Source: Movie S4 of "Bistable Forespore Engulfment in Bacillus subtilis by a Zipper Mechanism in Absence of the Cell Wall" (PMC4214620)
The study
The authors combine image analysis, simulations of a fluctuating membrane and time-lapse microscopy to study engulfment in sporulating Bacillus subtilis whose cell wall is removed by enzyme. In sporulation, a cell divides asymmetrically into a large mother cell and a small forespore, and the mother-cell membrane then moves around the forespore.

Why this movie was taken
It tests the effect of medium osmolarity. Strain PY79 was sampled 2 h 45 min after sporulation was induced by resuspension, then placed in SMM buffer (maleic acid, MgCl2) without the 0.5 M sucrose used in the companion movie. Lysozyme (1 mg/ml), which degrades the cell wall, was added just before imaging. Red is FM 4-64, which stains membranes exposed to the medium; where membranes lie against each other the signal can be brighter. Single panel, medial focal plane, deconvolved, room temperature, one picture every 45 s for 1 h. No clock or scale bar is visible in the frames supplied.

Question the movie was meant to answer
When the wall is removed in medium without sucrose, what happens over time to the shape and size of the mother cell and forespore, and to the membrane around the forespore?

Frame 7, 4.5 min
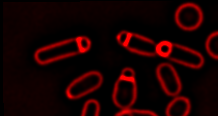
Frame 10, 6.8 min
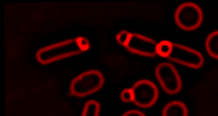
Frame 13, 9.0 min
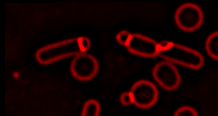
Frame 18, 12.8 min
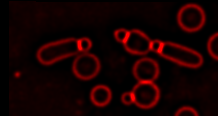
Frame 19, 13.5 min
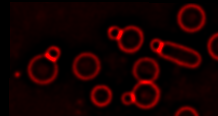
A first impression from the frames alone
Engulfing membrane unwraps from one side rather than evenly from the pole. Frames show that both forespores pass through lopsided cups. In the left-hand one, strong signal lies along one flank near 6.8 min. The other opens at a flank at 8.2 min, is a crescent along the opposite flank at 9.0-9.8 min, and only by 12.0 min is a band facing its mother cell. Known: engulfment is usually drawn as a roughly symmetric rim moving to the pole. Inference: the wall or the SpoIIQ-SpoIIIAH adhesion may fail locally, so one rim sector peels and the forespore rolls out sideways. In the second cell, the neighbouring mother cell blocks the pole and may set the opening direction. The one-sided cup could be an unreported intermediate of reversal.

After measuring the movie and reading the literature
Membrane cup is briefly lopsided as engulfment reverses
When the wall of sporulating bacteria is digested in medium without sucrose, the two forespores that start fully ringed each pass through a briefly lopsided membrane cup that later straightens; one of the two opened toward the pole first, and tilting cannot be fully told from one-sided peeling.

Two sporangia in this no-sucrose movie begin with the forespore ringed by bright membrane and end with it outside, joined to the mother cell by a bright patch. The first reader proposed that the membrane unwraps from one side.

What cannot be settled comes first. No wall or zipper label, no 3D stack and no frame between 11 and 12 exist, so the cause and the first step in the right-hand cell are untested. A test I had relied on, constant cup length in that cell, failed: the length depends on where the touching neighbour is cut off.

The lopsided cups themselves are real in two of two ringed forespores. The right-hand one is closed until frame 11 and in frame 12 is a U open on one flank. Its cup is tilted by 16-59 degrees in frames 12-14, depending on the cut, and comes back near the mother axis by frames 15-16. The left-hand one opens toward the pole first, with almost no tilt in frames 7-9, then tilts about 20 degrees for two frames and recovers. So only one of two opened on a flank. Two of two partly engulfed cells in the field stay within 6 degrees.

Tilting of cup and forespore together is the better reading, at about 45%. In the left-hand cell one flank regains bright membrane as the tilt appears, which one-way peeling does not predict. A neighbour changes shape just below at that time; a push is inferred. Peeling remains possible in the right-hand cell, whose uncut bright arc does shorten. Movement through the focal plane may contribute, since apparent forespore area roughly halves and recovers in both cells, although untilted cells also gain area.

In the sucrose movie, none of three retracting or non-advancing sporangia shows strong one-sided reversal, while two of two advancing ones are lopsided. A lopsided cup is not a signature of reversal.

The source paper prints these same cells in Fig 7A, lopsided stage included, but reports only that they retract, and its analysis assumes rotational symmetry. Its Fig 1, Fig 2 and Text S1 do not describe the tilt. The nearest known result is PMC5158138, where one-sided retraction under cephalexin is attributed to cup rotation. What is left is a two-cell case during wall digestion: of modest interest, chiefly a caution for axisymmetric analysis. Fast 3D imaging of blocked and free poles would decide it.

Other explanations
1. One-sided peeling (first reader's local failure of wall or zipper). About 30%. For: right cell is open on a flank in its first open frame, and with no cut the bright arc shortens 16.8 to 12.4 px as peeling predicts, though neighbour contact inflates the early value. Against: left cell opened axially and regained a flank (1 of 2).

2. Out-of-plane tilt or focal sectioning of a symmetric cup. About 25%. For: one medial plane; apparent area roughly halves and recovers in 2 of 2. Against: the tilt changes smoothly in plane; 2 of 2 untilted controls also gain area over time (71 to 95, 56 to 83 px2), so part of the area change can be a lens-shaped forespore rounding up.

3. Neighbour membrane mimicking a cup arm. Partly true in the right cell: it strongly changes measured tilt and length, but early tilt keeps its sign under every cut. The left cell has no cell at its pole.

4. Saturation, noise or drift: rejected; same tilts at higher threshold, controls within +/-6 deg.

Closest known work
PMC5158138 (eLife 2016; opened by keyword passages; its figures not viewed): with cephalexin the leading edge sometimes 'retracted on one side while advancing slightly on the other', which 'appears to be the rotation of the cup' relative to the lateral wall; bacitracin gives truly asymmetric migration in about 20% of sporangia. Same: a tilted cup gives one-sided retraction. Differs: wall present, drug-treated, after 90 min, no reversal of a closed ring. It cites asymmetric engulfment in SpoIID/SpoIIP-reduced mutants (papers not opened). Left as new: brief lopsided cups in two initially ringed forespores during lysozyme-driven reversal.
PMC4214620 (source, opened): same cells in Fig 7A, lopsidedness unremarked.
PMC6684271, PMC12720343: search openings only, not opened.

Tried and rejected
Constant cup length as proof of rigid rotation in the right cell: withdrawn, it depends on the mask, and control cup 2 also holds near 13.9 px over frames 3-6 before shrinking, so a few constant frames prove little. Brightness of cup arms: clipped. Ring arc centroid for the right cell: inflated by neighbour contact. Area dip as proof of out-of-plane motion: untilted controls also change area. One S1 advancing cup as pure rotation: its bright arc grows from 180 to 260 deg, so it is advancing too. Tracking lost cell 2 after frame 18 and missed cell 4 until re-seeded.

